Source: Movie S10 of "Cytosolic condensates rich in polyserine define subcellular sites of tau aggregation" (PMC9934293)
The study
The authors add tau seeds, from brain extract of tau transgenic (P301S) mice, to cultured human cells by lipofection. They film the cells to ask where tau aggregates grow and how these sites relate to RNA-protein condensates.

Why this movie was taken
It is the second example movie of stress granules, a cytoplasmic RNA-protein assembly. The cells are HEK293 tau biosensor cells, which express CFP- and YFP-tagged tau repeat domain (K18, P301S). They are treated with tau seeds and Pateamine A (50 nM in the related experiment), which blocks translation initiation and induces stress granules. Green is tau-YFP; aggregated tau appears as bright green signal. The other marker is G3BP1, a stress granule protein; the caption calls it G3BP1-Halo in red, the main text mRuby-G3BP1, and it appears magenta here. Blue is probably Hoechst (DNA), not named in the caption. Single merged panel. The printed clock runs from 00:00 to 21:50, read as hours:minutes; frames are probably 10 min apart. Scale bar 10 µm.

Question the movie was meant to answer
Where and when do tau aggregates appear and grow, and what is their position relative to G3BP1 assemblies over time?

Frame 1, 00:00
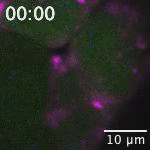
These HEK293 cells make a tau repeat-domain fragment carrying P301S, fused to CFP or YFP. On its own the fragment stays soluble; a fibrillar seed that reaches the cytosol can template it into amyloid, concentrating tau-YFP into a bright deposit. The added brain-derived seeds carry no fluorescent tag, so only the cell's own recruited tau would reveal them. Pateamine A disrupts eIF4A, the helicase that prepares mRNA for ribosome loading. In other work, stalled initiation lets polysomes run off, and the exposed mRNA binds G3BP1 and condenses into stress granules. The experiment asks whether seeded tau grows in, beside or away from these assemblies.

The stress response is already under way: G3BP1 is concentrated in compact cytoplasmic foci, the brightest about 2 µm across, with weaker G3BP1 signal around them. They sit in the cytoplasm beside broad rounded areas, probably nuclei, that hold little G3BP1. DNA signal is too faint to confirm those outlines. Tau-YFP is still dim and diffuse, including in these probable nuclei, and differs between cells, probably through expression level or focal depth. No focus stands out as an aggregate, and tau is not visibly enriched at the G3BP1 foci. Seeds or aggregates too small to resolve could still be present.

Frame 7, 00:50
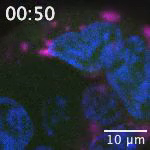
Stress granules persist, but seeded tau growth is not yet visible. DNA labelling climbs steadily over the 50 minutes and is most likely dye, probably Hoechst, entering the cells and binding chromatin. It confirms that the broad G3BP1-poor areas in the two upper cells are nuclei, now closely apposed or overlapping in projection.

G3BP1 stays in the cytoplasm, with foci tucked against the nuclear margins. One assembly remains at the tapered pole of the upper nucleus as the cells shift, then becomes more irregular. A cluster of small foci beside that nucleus gives way to fewer, larger ones, the biggest now nearly 4 µm long. Fusion of liquid-like granules could explain this, but movement through focus could too, as it could for the bright focus between the cells that has faded.

Tau-YFP remains diffuse, including in DNA-poor nuclear patches; the fragment is probably small enough to pass nuclear pores. It shows no deposit at or beside G3BP1, so granule assembly alone has not visibly concentrated tau.

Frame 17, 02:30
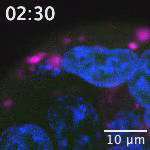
The stress granules are being remodelled rather than dissolved, and still without recruiting visible tau. In the upper cell, the large granule on the outer side of the nucleus stretches into a thin rod by 01:20. By 01:40 a compact focus and fainter pieces lie there, suggesting a deformable granule pulled or squeezed until it broke, though part may have left the focal plane. At the tapered nuclear pole, G3BP1 gathers into a rounded body 3 to 4 µm across that lasts until 02:20, then looks dimmer beside an irregular neighbour at 02:30. Rounding fits liquid-like coalescence; the persistence suggests translation is still blocked.

The upper nucleus becomes a smoother oval, probably as the cell shifts and relaxes. A small DNA-positive patch comes and goes beside its pole, so it probably lies near the limit of focus; it could be a micronucleus, or the edge of another nucleus.

Tau-YFP stays diffuse, including in DNA-poor nuclear patches, with no deposit at any granule. Two and a half hours of G3BP1 condensation have therefore produced no visible aggregate here.

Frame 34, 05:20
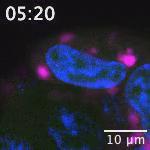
The stress granules keep meeting, deforming and rounding, and the brightest G3BP1 bodies now sit at the two ends of the upper nucleus. At the formerly tapered end, a small bright focus touches a dimmer one at 03:30; by 03:40 a single bright body stands there. It is stretched at 04:20 and round by 04:40, which fits fusion followed by surface-tension relaxation. At the opposite end, two bodies touch at 04:10 and look like one broad granule at 04:20, but a necked lobe reappears at 04:30 and stands apart by 04:40. This was therefore brief contact or overlap in depth rather than completed fusion. The main body persists about 3 to 4 µm wide, with another small lobe touching it at 05:20. Its jump in brightness by 04:00 is probably partly refocusing.

The DNA-positive patch comes and goes, so it probably lies at another depth, which leaves micronucleus or neighbouring nucleus undecided. The upper nucleus is now elongated and curved, and separates visibly from its neighbour.

Tau-YFP remains diffuse, with no bright deposit in nucleus or cytoplasm. Even these large, long-lived granules do not visibly concentrate tau, so G3BP1 condensation still precedes any detectable aggregation.

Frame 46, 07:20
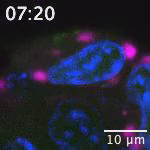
The first candidate tau aggregates are appearing, near the stress granules but not inside them. A tiny tau-YFP focus emerges at 07:00 along the outer edge of the upper cell, about 2 µm from the border of the nearest bright G3BP1 granule. By 07:20 it is replaced by a faint patch about 3 µm from that granule and a thin streak reaching toward its border. This fits seeded tau starting to collect cytosolic monomer in the peripheral cytoplasm, perhaps near seeds' entry sites. The signal is weak and changes between frames, so it needs to persist before it counts as growth. Most tau-YFP is still diffuse, and the largest, brightest granules show no enrichment.

Those granules remain deformable. At the nuclear end facing the neighbouring cell, the small lobe is absorbed by 05:40 and the body rounds by 06:00. It then stretches, bends into a dimmer crescent around the nucleus at 07:00, and is compact again at 07:20. The nucleus broadens at this end and tapers at the other, so shifting nucleus and cytoplasm probably squeeze the granule, which recovers as a liquid-like body would.

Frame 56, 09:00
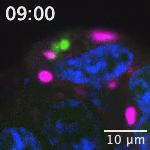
Seeded tau aggregation is now established in the upper cell, and it is drawing on that cell's soluble tau. A compact tau-YFP focus stands out in the peripheral cytoplasm by 07:30, persists through small dips that are probably focal, and its core reaches about 2 µm. From 08:10 a looser tau patch spreads from it, making a deposit about 4 µm long by 09:00. Over the same time diffuse tau-YFP in this cell's nucleus falls by about a third, while the neighbour's nucleus barely dims. Monomer leaving the nucleus as fibrils template it in the cytoplasm would explain this better than bleaching. A second tiny focus nears the large outer granule at 08:00 and is last seen at 08:10; another appears briefly at the cell edge at 08:30.

A small G3BP1 granule comes close to the patch at 08:20, touches it at 08:50 and overlaps it slightly at 09:00. The deposit first grew clear of bright G3BP1, so this looks like a later encounter.

The large granules exclude visible tau. The pole granule stays round, while the one facing the neighbouring cell shifts along the nucleus's outer side and stretches to about 5 µm, perhaps after absorbing the granule there at 07:20.

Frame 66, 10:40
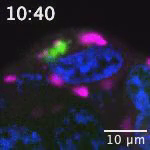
The seeded deposit grows fast while soluble tau drains from the same cell, and it meets a small stress granule repeatedly without merging with it. The looser patch becomes nearly as bright as the original focus, making a two-lobed body approaching 6 µm by 10:20, with nearly twice the in-plane tau of 09:00. Diffuse tau-YFP in this cell's nucleus drops to about a third of its level before aggregation, while the neighbour's stays almost unchanged. Continued templating of a shared nuclear and cytoplasmic pool fits best. By 10:40 the deposit's inner end overlaps the nuclear margin in projection, without visible tau aggregate inside the nucleus.

The small granule stands apart at 09:30, overlaps the deposit's edge at 09:50, separates by 10:10 and touches again at 10:20. At 10:40 pale overlap marks two edges of the deposit, where G3BP1 may be spreading over it or lying at another depth. This strengthens the reading of contact after growth began.

The large granules still exclude visible tau. Three G3BP1 bodies form a row along the nucleus's inner side at 10:10 to 10:20 and are apart again by 10:30; the lowest may belong to the cell beneath, so this need not be fusion. The large outer granule shortens, then bends against the nucleus.

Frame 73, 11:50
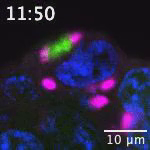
The tau deposit's growth slows sharply as its supply runs down, and it now sits between two stress granules, touching both without visibly blending into either. Diffuse tau-YFP in this cell's nucleus has fallen to about a quarter of its earlier level, and its cytoplasm is dimmer too, while the neighbour keeps its tau. The deposit stretches to between 6 and 7 µm but holds no more in-plane tau than at 10:20, so it may be swinging flatter into focus. With translation probably still blocked, the cell may be unable to refill the pool.

The small G3BP1 body sharpens against the deposit's outer side by 11:00 and overlaps it as a bright spot at 11:10. It is paler at 11:30, then at the edge by 11:40 and capping one end at 11:50. This mobility suggests a granule sliding over or under the fibrils rather than one from which tau is growing. The large outer granule shortens and touches the other end from 11:20, except for a small gap at 11:40, with a fairly sharp boundary. G3BP1 may stick to dense fibrils, although crowding under the cell edge could also press them together.

The deposit separates from the nuclear margin, supporting a cytoplasmic location, and the nucleus becomes indented beside it. A bright granule appears at the nuclear end facing the neighbour by 11:10; it could have split from the outer granule or drifted into focus. The other granules still show no visible tau.

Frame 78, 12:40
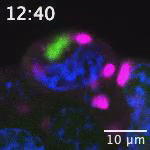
The tau deposit holds its size while its stress-granule contacts loosen, so touching these granules is not lasting. The cell's diffuse tau is now nearly used up, so the lack of growth says little about whether contact helps or hinders it. The small G3BP1 body that capped its outer end smears faintly over the deposit at 12:00 and is almost gone by 12:20; it may have dispersed or slid out of focus. The large outer granule stays against the other end until 12:30, then by 12:40 lies slightly apart along the cell edge, with only faint G3BP1 between them. The deposit remains a rod of about 6 µm that pivots as a unit, as expected of cohesive fibrils.

The cell rounds, and its nucleus becomes concave around the deposit, consistent with local pressure or crowding. The pole granule fades against the nuclear margin, probably by changing depth.

In the neighbour, two G3BP1 bodies touch at 12:20 and form one elongated body at 12:30, consistent with fusion. No tau deposit is visible there, so even large granules do not visibly concentrate tau.

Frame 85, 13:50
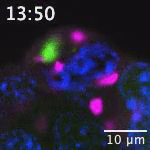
The tau deposit keeps its cohesion while stress granules around it deform and change partners, which again points to two materials that touch without mixing. The deposit pivots as a rod until 13:10, then looks shorter and rounder from 13:30. Fibrils tilting out of the focal plane or packing together explain this better than disassembly, as the core stays bright.

The outer granule leaves the cell edge by 12:50. A small, irregular G3BP1 body lies near there from 13:00, smears along the edge at 13:30 and is compact at 13:50, so the large granule may have fragmented or changed depth. G3BP1 pieces from the pole move toward the deposit: by 13:50 one touches its outer end and another fills a nuclear notch beside it. These late arrivals fit encounter rather than tau growing from a granule.

The granule facing the neighbour flattens into a wedge against the nucleus. The neighbour's large granule stretches, compacts, then vanishes by 13:40, probably leaving focus, since other granules persist.

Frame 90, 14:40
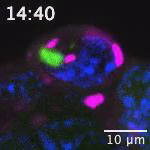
The tau deposit behaves as a stiff, cohesive body while liquid-like stress granules slip around it. By 14:40 it has pivoted and again looks like a rod of nearly 6 µm, so its earlier shortening was probably tilt, not disassembly. The G3BP1 piece at its outer end detaches by 14:00 and breaks into tiny foci by 14:20. Another G3BP1 body overlaps the outer tip at 14:30, then lies against it as a separate granule at 14:40. The notch granule stays close, ending wedged between deposit and nucleus. Fibril surfaces may hold G3BP1 weakly, but crowding could also keep them together.

A second, tiny tau-YFP focus persists in the cytoplasm between deposit and nucleus, mostly apart from bright G3BP1; it could be a separate aggregate or a shed fragment.

The wedge granule smears, appears as two pieces by 14:20, then becomes one 5 µm crescent around the nucleus, consistent with fusion and compression. It nearly touches the neighbour's granule at 14:00 without merging, probably because membranes separate them.

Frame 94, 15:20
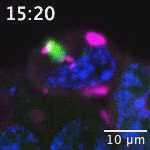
Stress granule material now engages both ends of the tau deposit at once. At the outer tip, a small G3BP1 body touches the deposit at 14:50, overlaps it as a near-white spot at 15:00, and keeps a G3BP1 stub outside the tau through 15:20. At the inner end, the notch granule separates at 14:50 and re-contacts by 15:00. It then stretches along the deposit's edge and becomes a beaded string reaching the nuclear margin by 15:20. G3BP1 may be wetting the fibrils and being pulled apart as the stiff rod pivots, though stacking in depth could mimic overlap. The overlap covers about as much of the deposit as it did at 11:30. The deposit shortens slightly, probably by tilting, and gains no tau; with this cell's diffuse tau nearly exhausted, contact could hardly bring growth now.

Away from tau, G3BP1 haze above the nucleus gives way to a bright granule that compacts to about 5 µm, partly perhaps by refocusing. The crescent fades by 15:00, and a flattened granule lies under the nucleus from 15:10. It could be the crescent sliding around, or the neighbour's granule pressed against the boundary. Neither contains visible tau.

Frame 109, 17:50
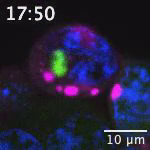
The tau deposit sheds its stress granule contacts and stays intact, so continued G3BP1 contact is not needed to hold the aggregate together. At 16:10 G3BP1 still caps both ends, overlapping the outer tip, but by 16:30 only small foci remain around the deposit while a brighter granule lies near the cell edge. An elongated granule presses against its side at 17:00. By 17:30 the deposit stands clear, and by 17:50 it is again a rod of about 6 µm, with a small granule close to one end. That reversibility favours weak sticking or crowding over stable wetting of fibrils. Tau shows no clear net growth, perhaps because little soluble tau remains.

The cell rounds, and its nucleus spreads after 17:00 into a broad shape curving around the deposit, probably through rotation or relaxation. The large granule at the outer margin flattens against the nucleus by 17:30 and is only haze over it by 17:50, perhaps squeezed out of focus. Beneath the nucleus, one granule with a small tail gives way to a row of three, consistent with splitting or drift into focus; none contains visible tau.

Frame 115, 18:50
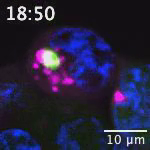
Stress granule material now covers most of the tau deposit in projection, a far stronger overlap than before, but one that comes hours after the aggregate formed. Pale G3BP1 overlap shifts from one end at 18:00 to the outer side by 18:10, then lines much of the deposit's rim at 18:40. G3BP1 haze over the nucleus gives way to a bright granule at the cell edge, which reaches over 4 µm by 18:40. Ten minutes later it is reduced to a cap on the deposit, whose body is nearly white. The granule probably slid over or under the fibrils, or wetted and spread across them; true mixing cannot be told from stacking in depth.

The deposit turns and shortens to a compact oval, probably by tilting, with no clear gain in tau.

Below the nucleus, the granules merge into a round body by 18:10, then stretch and break up. By 18:50 a scatter of small foci surrounds the deposit, consistent with liquid-like G3BP1 being sheared as the stiff aggregate turns.

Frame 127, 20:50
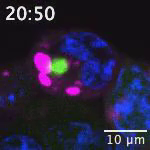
The tau deposit and stress granule material separate again into adjoining bodies, so the near-white overlap at 18:50 was probably granule lying over or wrapped around fibrils, not lasting mixing. By 19:10 the bright G3BP1 granule lies against the deposit's outer side, although a pale tint still covers much of the tau, as if a thin layer remained over or under it. Overlap then strengthens, covering much of the deposit at 19:50, and shifts to one end by 20:10 and 20:30. At 20:50 only a narrow pale seam remains between the deposit and a granule about 5 µm long, which touches a smaller one. Repeated contact suggests weak adhesion, though a crowded rounded cell could also keep them together.

The scattered foci give way to two compact bodies by 19:10 and one by 19:30, consistent with liquid-like fusion after fragmentation. A second granule beside it at 20:20 touches it at 20:30 and the two form one continuous body over 5 µm long at 20:40, as in fusion. By 20:50 it is only about 3.5 µm long, through rounding, depth change or both.

The deposit ends as a round profile about 4 µm across, probably a rod seen more end-on. It shows no clear growth, as expected in a cell whose diffuse tau is spent.

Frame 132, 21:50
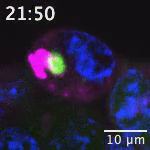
The tau deposit and the stress granules end the film as touching, still distinct materials. At 21:00 G3BP1 overlaps most of the deposit in projection, but by 21:10 the pale zone has shrunk to one side. The overlap broadens again, and at 21:50 it covers the deposit's outer half while the side facing the nucleus stays clearest. Weak adhesion or crowding still explains this repeated contact better than mixing. The deposit turns into a short oval of about 5 µm, with no clear growth.

G3BP1 keeps its liquid-like behaviour: two granules near the cell edge join by 21:10 into a body nearly 8 µm long, which shortens to about 6 µm by 21:20 to 21:30. By 21:50 it is gone, while the granule on the deposit has become larger and hooked, so the two may have fused, or one left focus. That change falls in a twenty-minute gap between the last two time points, so its course was not seen.

Across the movie, tau first accumulated outside the bright granules, about seven hours after they were already present. Contact began while the deposit was still growing and did not visibly speed it. The later, broader contact came after the cell's diffuse tau had run down, so it cannot show what granules would do to growth.

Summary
HEK293 cells supply soluble tau-YFP, which seeds can template into fibrils, while Pateamine A blocks translation initiation and keeps G3BP1 in stress granules. G3BP1 foci are present at 00:00, and many later coarsen, stretch, round up and apparently fuse, as liquid-like bodies would. Tau-YFP stays diffuse until a tiny peripheral focus appears at 07:00 in the upper cell. A compact deposit stands out by 07:30; the whole deposit is about 4 µm long at 09:00 and nearly 6 µm at 10:20. As it grows, diffuse tau-YFP drains from the same cell's nucleus, to about a third by 10:40 and a quarter by 11:50, while a neighbour without a visible deposit loses little. Growth slows sharply after 10:20, with at most a small later gain. The deposit pivots as a cohesive rod of about 6 µm, and its later shortening is probably tilt. From 08:50, granules touch it, overlap it and separate repeatedly. The strongest overlap comes at 18:50, but a distinct boundary returns by 20:50. At 21:50 a large hooked granule overlaps the deposit's outer half, while its nuclear side stays clearest. Tau fibrils and G3BP1 thus behave as separate materials that meet often, through weak adhesion or crowding.

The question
Partly answered. In the one cell with a large, lasting aggregate, tau accumulates from 07:00–07:30 in the peripheral cytoplasm, about 2 to 3 µm from the nearest bright G3BP1 granule (07:00, 07:20). It grows mainly until about 10:20. Contact begins at 08:50, becomes repeated by 10:40, and stays intermittent to the end (12:40 apart, 15:20 at both ends, 21:50 broad overlap). Large granules elsewhere contain no visible tau. So bright stress granules were not the visible birthplace, and the early contacts did not visibly speed growth. Most later contact came after soluble tau had run down, so it is no test of an effect on growth. One cell in one plane cannot exclude nucleation at faint or unresolved G3BP1, or tell surface wetting from stacking in depth.

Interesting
1. Diffuse tau-YFP in the upper nucleus starts to fall around 07:20, when aggregation begins, and is mostly gone by 11:50, while the right-hand neighbour's nucleus loses only about a tenth over that time. The cytoplasmic deposit probably drains a shared nuclear and cytoplasmic pool, and blocked translation may prevent refilling, which together would explain the growth plateau. Fairly sure of the depletion, since bleaching would dim both cells; less sure of the cause of the plateau, because the deposit's displayed signal is near its ceiling. Measure total and soluble tau-YFP in z-stacks, with unseeded and untreated controls.

2. The nucleus becomes concave around the deposit by 12:40, and the cell rounds. The aggregate could press on the nucleus, rounding could crowd them together, or the cell could be failing: prolonged Pateamine A exposure leads to apoptosis in A549 cells (PMC5744162). Low confidence in cause. Label the lamina, cell membrane and a caspase reporter, and compare Pateamine A-treated cells with and without aggregates.

3. Granules cap the ends of the rod at 11:50, 15:20 and 16:10, and in the companion Movie S9 a long tau deposit likewise carries granules at both tips at 21:00. Fibril ends may be sticky for G3BP1, or the two may simply be packed end to end. Low confidence. Image both in fast 3D, and test whether inert particles of similar size also gather at the tips.

